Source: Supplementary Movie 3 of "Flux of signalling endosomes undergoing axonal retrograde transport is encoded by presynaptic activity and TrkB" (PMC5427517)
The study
The authors grow rat hippocampal neurons in microfluidic devices that separate nerve terminals from cell bodies, label material taken up at the terminals, and film its transport along axons to examine how presynaptic activity and the neurotrophin receptor TrkB relate to this traffic.

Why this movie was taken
It is the ANA-12 condition in a set that also includes resting (low K+), stimulated (high K+) and stimulated plus K252a neurons. Neurons were pretreated for 30 min with 0.5 µM ANA-12, a TrkB antagonist. Terminals were then given fluorescent cholera toxin subunit-B (CTB) for 5 min in depolarising high K+ buffer, washed and returned to growth medium, for 2 h according to the methods. Single panel: an axon channel, imaged live by confocal microscopy in the region near the soma chamber. Magenta is CTB, marking endocytosed carriers; the grey image appears to be transmitted light (not stated). Which end faces the soma is not labelled. 500 frames, about 0.19 s apart, 0 to 94.81 s on the printed clock. Scale bar length is not given for the movie (10 µm in the related figure).

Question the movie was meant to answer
How many CTB carriers are seen in the axon channel under this treatment, and how, if at all, do they move?

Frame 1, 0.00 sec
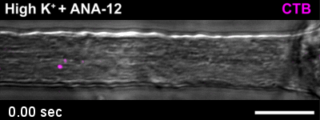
A bundle of hippocampal axons fills this microchannel, its fine lengthwise striations in the grey image suggesting many thin processes packed side by side, too tight to separate individually. Each axon links distant terminals to its cell body along microtubules that in axons point plus-end outward, so dynein hauls endocytosed cargo toward the soma while kinesins carry material out. CTB binds the ganglioside GM1 on the terminal membrane and is internalised with it; because it was given only to terminals, any CTB carrier this far along has most likely travelled retrogradely. High K+ depolarises terminals, opening calcium channels and driving vesicle release followed by compensatory endocytosis. Activity can also release BDNF, whose receptor TrkB enters signalling endosomes in other neurons. ANA-12 antagonises TrkB, so the experiment asks whether activity-driven carrier traffic depends on that receptor.

At this instant the axons hold few detectable carriers: one bright CTB spot, two dimmer ones close by, and a few barely detectable specks elsewhere, leaving most of the channel empty. The bright spot could be a large, heavily loaded endosome or several clustered together. Sparse labelling fits reduced uptake or reduced transport, but a single frame without the other conditions cannot distinguish these, nor show which carriers are moving.

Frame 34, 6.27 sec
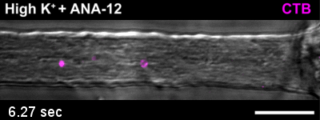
Motors are hauling the few labelled carriers along the axons at speed, so dynein-driven transport probably still works despite the ANA-12 pretreatment. The original bright carrier advances toward the channel mouth without visible reversal, and a second enters behind it and follows the same way; the second, not a paused original, now sits near the first one's starting place. Both accelerate, as could happen when more motors engage or a local obstacle is cleared. If the bar is 10 µm, the leader averages roughly 2 µm/s, plausible for fast dynein transport. A dimmer carrier apparently moves the same way more slowly, then stalls. The shared direction supports retrograde travel, with the soma probably beyond the mouth.

The leader elongates and now looks like a broken ring: perhaps CTB on the membrane of a large endosome or a small cluster, though defocus could contribute. Sparse labelling may therefore reflect fewer carriers being loaded or launched rather than stalled motors, but other conditions must test that.

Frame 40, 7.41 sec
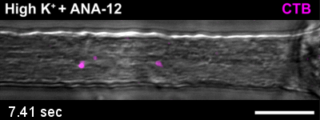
Dynein probably keeps driving both bright carriers toward the channel mouth in long, unbroken runs, as neither pauses nor reverses. If the bar is 10 µm, the trailing carrier covers about 3.3 µm at roughly 3 µm/s and the leader about 2.6 µm at just over 2 µm/s, so the gap between them closes slightly. That difference may reflect how many motors are engaged on each carrier, or local crowding.

The dimmer carrier hardly moves as the bright one approaches it along a slightly offset path. Its stall is therefore local: it may be tethered, held by opposing motors or without engaged motors, while transport nearby continues.

The leader's broken ring breaks into faint patches and then becomes compact again within a second, so the earlier ring is better explained by defocus or weak signal than by a large hollow endosome. No new bright carrier enters, so traffic remains sparse but fast under ANA-12.

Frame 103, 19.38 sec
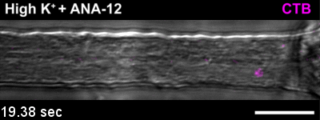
Dynein probably keeps both bright carriers running toward the likely soma side. The leader reaches the channel mouth by about 15.4 s and runs straight on past it until it leaves the field at about 17 s. If the bar is 10 µm, it averages about 2.7 µm/s and the trailing carrier about 2.5 µm/s, with no visible reversal. The gap between them does not keep closing as it seemed to earlier, so their motors perform similarly. The follower slows to about 1.4 µm/s short of the mouth, perhaps through crowding or fewer engaged motors.

The dim carrier, stalled until about 11.4 s, resumes the same direction in uneven steps of roughly 0.7 µm/s overall. Its motors could evidently re-engage, so it was paused rather than permanently tethered. Another faint carrier behind it stays nearly still. Along one channel edge, two more dim carriers run the same way at roughly 2 µm/s, one pausing for about a second near 11–12 s.

The follower fades into patches, then partly tightens while still travelling, which fits passage out of focus better than disassembly. No comparably bright carrier replaces the pair: flux stays low under ANA-12, but transport is competent.

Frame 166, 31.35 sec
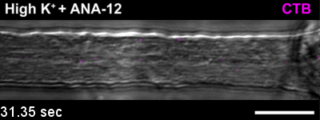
Dynein probably keeps transport going with a new set of smaller or less heavily loaded carriers as the bright pair leaves. The remaining bright carrier refocuses to a compact spot by 21.3 s, supporting defocus over disassembly, and is past the mouth by 23.4 s.

Three dimmer CTB carriers now travel from the probable terminal side. Two seem to follow nearly the same track toward one channel edge, perhaps in one axon or a tight fascicle: the leader is visible from about 22 s and the second enters near 23.4 s. If the bar is 10 µm, the leader covers roughly 20 µm in 8 s: over 3 µm/s at first, about 1 µm/s around 26–27 s, then again above 2 µm/s. The slowdown could reflect temporary loss of engaged motors or opposing motors. The third, in mid-channel, holds about 3.4 µm/s for some 20 µm without a pause, so the edge carrier's slowdown is local. Other dim carriers move the same way more slowly, while at least two faint ones stay put.

"Flux stays low" therefore needs qualifying: bright carriers are rare, but dimmer traffic continues under ANA-12.

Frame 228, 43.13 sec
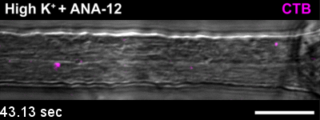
Motors carry CTB in both directions through the bundle, although most carriers, probably dynein-driven, head toward the likely soma side. If the bar is 10 µm, the two dim edge carriers both start near 3 µm/s. The leader holds about 2–3 µm/s and is lost at the mouth after 39 s, while the follower first gains on it, then pauses twice and slows to about 0.6 µm/s near the mouth. As the earlier bright follower also slowed there, crowding or axon bending at the exit could add drag, although the leader's steadier passage suggests motor engagement matters too.

From about 35 s, one dim carrier in the terminal-side part runs backward, covering about 16 µm toward the terminals at roughly 2 µm/s until it leaves the field near 43 s, probably hauled by kinesin. In other hippocampal axons, Rab5 endosomes also move both ways with a strong retrograde bias (PMC6385319).

In mid-channel, one carrier reaches about 4 µm/s before the mouth and a small one keeps near 3 µm/s. A large carrier enters around 39 s, runs at just over 2 µm/s and brightens with a short trailing extension, perhaps a tubule or clustered endosomes, though refocusing could explain this. Two faint carriers stay parked. Heavily labelled carriers therefore still arrive intermittently under ANA-12.

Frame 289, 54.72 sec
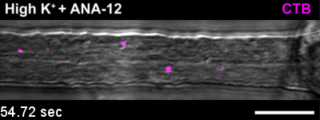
Motors now handle each carrier very differently along the bundle, and labelled traffic thickens: three bright carriers and several dim ones share the channel, so flux under ANA-12 comes in bursts rather than staying low. If the bar is 10 µm, the large carrier starts near 2.5 µm/s, almost stops around 48 s, moves on, nearly stops again around 52 s, then surges at about 3 µm/s. Its engaged motors may detach and rebind, or crowding may hold it. A compact carrier overtakes it on a slightly offset path at roughly 3 µm/s, so the hold-up is local, perhaps confined to another axon or microtubule.

Near one channel edge, a new bright carrier enters and parks from about 49 s, while dimmer ones run past at over 3 µm/s. Against this flow, a small dim carrier starts just inside the mouth near 47.5 s and runs toward the terminals. It fades in places but apparently covers over 25 µm by the end at nearly 4 µm/s, passing the large carrier. Such a steady, fast run points to kinesin pulling outward rather than recoil of an axon; the bright carriers all still move one way.

The large carrier spreads into a patch and crescent before becoming compact again, so its earlier trailing extension probably reflected defocus rather than a tubule.

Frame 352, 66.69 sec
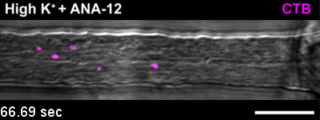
Motors, probably dynein, are bringing a fresh group of well-labelled CTB carriers along the axons as the previous group leaves: five bright ones share the terminal-side half by the end, supporting bursty arrival under ANA-12. If the bar is 10 µm, the large carrier peaks near 3.8 µm/s, stops for about 2 s just short of the mouth, then resumes at over 2 µm/s and fades as it passes into the mouth. It is the third to slow there, strengthening the idea of a local hindrance, although others pass steadily.

The carrier parked near the channel edge does not really restart: from about 57 s it creeps forward only some 3 µm at roughly 0.4 µm/s, as if weakly engaged, and stops again. Two bright neighbours enter behind it and pass that spot. One, on almost the same track, reaches it near 63.7 s; one carrier runs on at 2–3 µm/s and one stays, most simply because the newcomer overtook, though they merge too briefly to exclude a swap. The other overtakes on an offset path. Such independent timing suggests control by each carrier's motors or track rather than bundle-wide signalling.

In the mouth-side half, a faint carrier apparently runs the other way at 2–3 µm/s, probably kinesin-driven, from about 58 to 63.5 s.

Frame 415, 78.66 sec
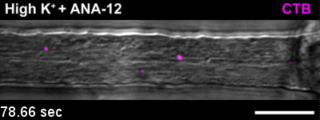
Motors, probably dynein, carry the latest burst of CTB carriers toward the likely soma side, and traffic thins behind it as no comparably bright group enters. If the bar is 10 µm, the leader speeds up from about 1 to 3.5 µm/s and is still near 3 µm/s as it reaches the mouth and is lost, so any hindrance there is selective, perhaps limited to certain axons or tracks. A second bright carrier runs at 1.5–2.7 µm/s, nearly stops around 75–77 s, then resumes near 2 µm/s. A neighbour along the channel edge keeps moving during that stop, so the pause is again local.

A third carrier slows to a halting creep and dims. Near the terminal side, another stays parked while a dim one passes it, apparently slips back about 0.7 µm, then moves forward. If it is one carrier throughout, that hints at kinesin opposing dynein, though slack tethering or axon movement could also explain so small a backstep. Sustained runs by the bright carriers remain one-way under ANA-12.

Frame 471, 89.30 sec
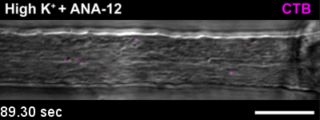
Motors, probably dynein, re-engage on two stalled CTB carriers as the bright burst finishes passing toward the likely soma side. If the bar is 10 µm, the second bright carrier reaches about 3 µm/s, nearly stops for under a second around 84.5 s a few micrometres short of the mouth, then runs on at about 2.5 µm/s and is lost by 87.6 s, another case of slowing there. The halting third carrier stays put until about 81 s, then runs steadily at 1.4–2.2 µm/s, so its creep was a reversible pause.

The carrier parked near the terminal side sets off at 2–3 µm/s, then decelerates progressively and has stopped by about 88 s. Motor detachment, an opposing motor or a local obstacle could cause this; since the third carrier keeps moving, the cause is again local. Its earlier small backstep did not lead to a sustained reversal.

Through the same region, a small dim carrier runs the other way from about 81 to 85 s, covering some 16 µm toward the terminals at about 4 µm/s without a pause, probably driven by kinesin. Outward transport is therefore available too, though minor. Dim carriers still enter, but no bright group follows, so inward flux under ANA-12 ebbs while transport remains competent.

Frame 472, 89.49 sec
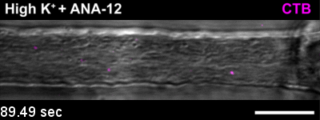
Dynein probably keeps the remaining CTB carriers edging toward the likely soma side, but 0.19 s is too short for a new transport event to stand out. If the bar is 10 µm, the bright carrier nearest the mouth, probably the previously halting third one, advances about 0.2 µm. A dimmer mid-channel carrier shifts roughly 0.4 µm the same way. Both steps fit the 1–2 µm/s runs seen earlier, although each is close to the position error.

The carrier near the channel edge dims in place, another dim one toward the mouth disappears, and one near the terminal side becomes distinct. The axon striations and wall also change sharpness together, so a small focus shift explains these changes better than vesicles fusing, dispersing or arriving. A speck now outside the channel, where no axons run, warns that the faintest single-frame signals may be noise. Labelled traffic under ANA-12 therefore remains sparse, with no visible reversal.

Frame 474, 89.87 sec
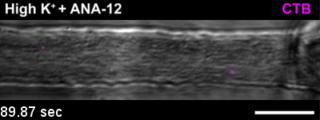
Dynein is probably driving a newly distinct CTB carrier from the terminal side quickly toward the likely soma side. If the bar is 10 µm, it covers about 1.3 µm in 0.38 s, or roughly 3.3 µm/s, always forward. This consistent run makes it a real moving carrier, so the previous note's focus explanation accounts at most for when it became visible.

The mid-channel carrier follows more slowly, about 0.5 µm or 1.2 µm/s. The bright one nearest the mouth barely advances, near 0.1 µm, so it may be pausing, though the interval is too short to be sure. It is still well short of the mouth, so the suspected hindrance there need not be involved. The differing speeds again suggest each carrier's own motors or track set its pace.

That carrier dims and briefly broadens as the axon striations also soften, which fits defocus rather than loss of CTB. The speck outside the channel vanishes, supporting noise. The few carriers visible here all move toward the likely soma side, but dimmer ones could be hidden.

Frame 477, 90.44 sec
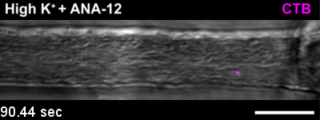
Dynein has probably re-engaged on the bright CTB carrier nearest the channel mouth. It barely moves for the first 0.2 s, then advances about 0.8 µm in the next 0.4 s, or roughly 2 µm/s if the bar is 10 µm. Its suspected pause was therefore real but very brief, as expected if a few motors detach and rebind.

The terminal-side carrier holds an even pace of nearly 3 µm/s in the same direction, extending its earlier run. The mid-channel carrier gains about 0.6 µm, nearly all in the final step, so it may move in short bursts, though each step is close to position error.

The bright carrier starts to brighten before the axon striations sharpen, so shared focus changes explain its brightness less well than I suggested. It may be shifting in depth within its own axon. Faint specks appear for one frame each and cannot count as new arrivals. Traffic under ANA-12 stays sparse, with no visible reversal.

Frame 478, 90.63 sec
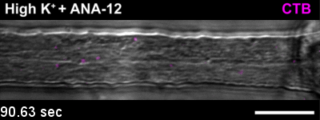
Motors, probably dynein, keep the bright CTB carrier nearest the mouth running: it gains about 0.5 µm in 0.19 s, or nearly 3 µm/s if the bar is 10 µm, so its re-engagement after the brief pause holds. A carrier near the terminal side, probably the one tracked earlier, advances by a similar amount. Both dim.

Meanwhile the carrier by the channel edge brightens in place, a faint patch tightens into a compact spot with little movement, two spots become distinct nearby, and the mid-channel carrier is lost. The channel walls change sharpness together, so a focus shift through axons stacked at different depths best explains these opposite changes, rather than a burst of arrivals. Linking the new spots to earlier neighbours would often require speeds above 10 µm/s, too fast for dynein.

"Sparse" in earlier single-frame notes should therefore be read as a minimum, because carriers in out-of-focus axons go uncounted. No reversal is evident.

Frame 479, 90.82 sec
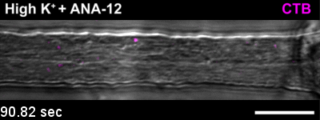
Motors, probably dynein, advance two dim CTB carriers near the terminal side toward the likely soma side. They lie on separate tracks and each gains about 0.4–0.5 µm in 0.19 s, or 2–2.5 µm/s if the bar is 10 µm. The carriers near them and the bright one by the channel edge stay in place, so this is unlikely to be drift of the whole bundle, although one step cannot confirm a run.

The edge carrier brightens where it is parked. A faint spot just short of the mouth also brightens, its shift of under 0.2 µm too small to read as movement, while two mid-bundle carriers fade in place. The axon striations sharpen at the same time, supporting a shifting focal plane rather than CTB loss or vesicle fusion. The carrier that was running nearest the mouth is no longer clear, but it had roughly 8 µm left, too far to exit in this time, so it was probably defocused. No reversal can be established from this single step.

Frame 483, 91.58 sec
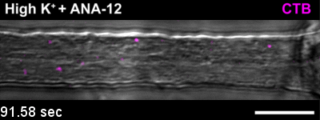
One CTB carrier just short of the mouth moves backwards, toward the terminals, probably pulled by kinesin or released by brief loss of dynein. It moves about 1 µm in the first 0.6 s (1.3 µm/s over the whole interval if the bar is 10 µm) and then holds, while the channel-edge carrier stays parked, so bundle drift does not explain it. Recoil of a single axon or tether could. Unlike the long backward runs of dim carriers seen earlier, this excursion is short, and no earlier forward run is securely linked to it.

Most other traffic still heads toward the likely soma side. The two terminal-side carriers that had shown only one step now confirm their runs: the upper advances at roughly 1.8 µm/s and then fades, and the middle one keeps near 4 µm/s until it becomes confused with a neighbour. The lower carrier also runs on at about 2.4 µm/s while brightening. Another faint carrier behind them apparently follows at nearly 3 µm/s.

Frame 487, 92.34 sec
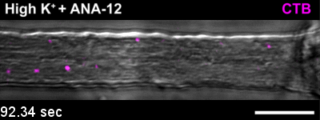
Motors, probably dynein, carry a small convoy of CTB carriers in from the terminal side, while the reverse movement near the mouth halts. The spot that had been moving backwards shifts only about 0.1 µm in 0.76 s. Opposing motors in balance, a tether or finished axon recoil would all fit; it has neither moved further back nor resumed travel toward the likely soma side, so a pause and an end cannot yet be told apart.

If the bar is 10 µm, the convoy's rear carrier holds about 2.6 µm/s and its leader averages roughly 3 µm/s. The middle one brightens and rounds up as it slows from about 2.5 to just over 1 µm/s, perhaps losing engaged motors, so the rear one gains on it. A fainter carrier becomes visible behind them. Ahead, two dim carriers run forward at 2–2.4 µm/s, one until it fades.

The channel-edge carrier stays parked, dimming and recovering in place, which favours focus changes over loss of CTB. Traffic under ANA-12 thus picks up again after the lull.

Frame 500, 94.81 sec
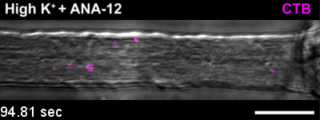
Motors now carry CTB carriers in opposite directions close to the channel mouth. The spot that had moved backward holds still until about 93.5 s, then moves another 1.3 µm or so toward the terminals at roughly 1 µm/s, if the bar is 10 µm, so its halt was only a pause. Kinesin pulling against or without dynein now seems likelier than one axon recoil. Meanwhile a dim carrier on a slightly offset path approaches it at about 2 µm/s, probably driven by dynein, so drift of the whole bundle cannot explain the reversal.

In the convoy, the rear carrier speeds up from about 2 to nearly 4 µm/s, the middle one keeps roughly 2.3, and the large one recovers from 1.3 to about 1.7. The last two break into patches together while still advancing, which favours defocus over disassembly. The channel-edge carrier stays parked.

The movie ends with intermittent, mostly one-way traffic: transport remains competent under ANA-12, but whether carrier numbers fall needs the other conditions.

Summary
Hippocampal terminals internalise CTB with their membrane, and microtubule motors move the resulting carriers through a dense axon bundle. Because only terminals received CTB, travel toward the channel mouth is probably dynein-driven and retrograde, though neither motor nor soma end is marked.

At 0 s, one bright carrier and two dimmer ones stand out. The bright carrier and a follower run through the mouth and leave the field by about 17 and 24 s. Mainly dim carriers follow until a large one enters near 39 s. Traffic then thickens: five bright carriers share the terminal-side half by 66.7 s, thin out by about 87 s, and another convoy arrives from 91 s. If the bar is 10 µm, runs are mostly 1–4 µm/s, broken by reversible stalls while neighbours pass. A few dim carriers run the other way for long distances (about 35–43, 47–55 and 81–85 s, and probably 58–63 s), and from about 90.8 s one spot near the mouth moves backward in two short bouts. Shared changes in carrier brightness and axon sharpness suggest that focus shifts hide or reveal some carriers.

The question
The movie answers this partly. Axons hold few CTB carriers at once: three clear ones at 0.00 s, and roughly ten visible spots in a typical frame, mostly dim and including a few that stay parked. About 20 forward passages are detected at mid-channel in 95 s. These are rough minimum counts, since defocused carriers are missed and single-frame specks may be noise.

Movement is clearer. Most carriers, including every bright mobile one, run toward the mouth with pauses; a small minority of dim ones run steadily toward the terminals at 2–4 µm/s. Transport in both directions therefore continues after ANA-12. By the same count, the companion stimulated movie holds about 30 spots per frame and has two to four times as many forward passages, while the K252a movie resembles this one; the resting movie carries too much immobile label to compare. Both the stimulated and K252a movies also contain backward runs, so these are not peculiar to ANA-12. One field per condition fits fewer moving carriers under ANA-12 but cannot establish it.

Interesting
Carriers arrive in bursts, around 55–67 s and after 91 s. Terminals could release endosomes in batches, or a few axons could supply most traffic. Confidence is moderate to low, because focus drift and chance clustering could mimic bursts. Long recordings of sparsely labelled single axons, tested against random arrival, would help.

Several carriers slow or stop within a few micrometres of the mouth (about 18–19, 36–44, 61–63 and 84–85 s), while others pass at full speed. Some axons may bend, be crowded or have altered microtubules there. The slowing is fairly secure, its cause is not. Mapping pauses against labelled microtubules and mitochondria, in channels with differently shaped exits, would test it.

A minority of CTB carriers run toward the terminals, the clearest covering about 15 µm or more without turning. Kinesin probably carries them; in other hippocampal axons, Rab5 endosomes also move both ways with a strong retrograde bias (PMC6385319). They could be endosomes that turned back, or CTB re-exported from the soma. The movement is secure, its origin is not. Following single carriers over longer distances, and acutely inhibiting kinesin or dynein, would separate these.

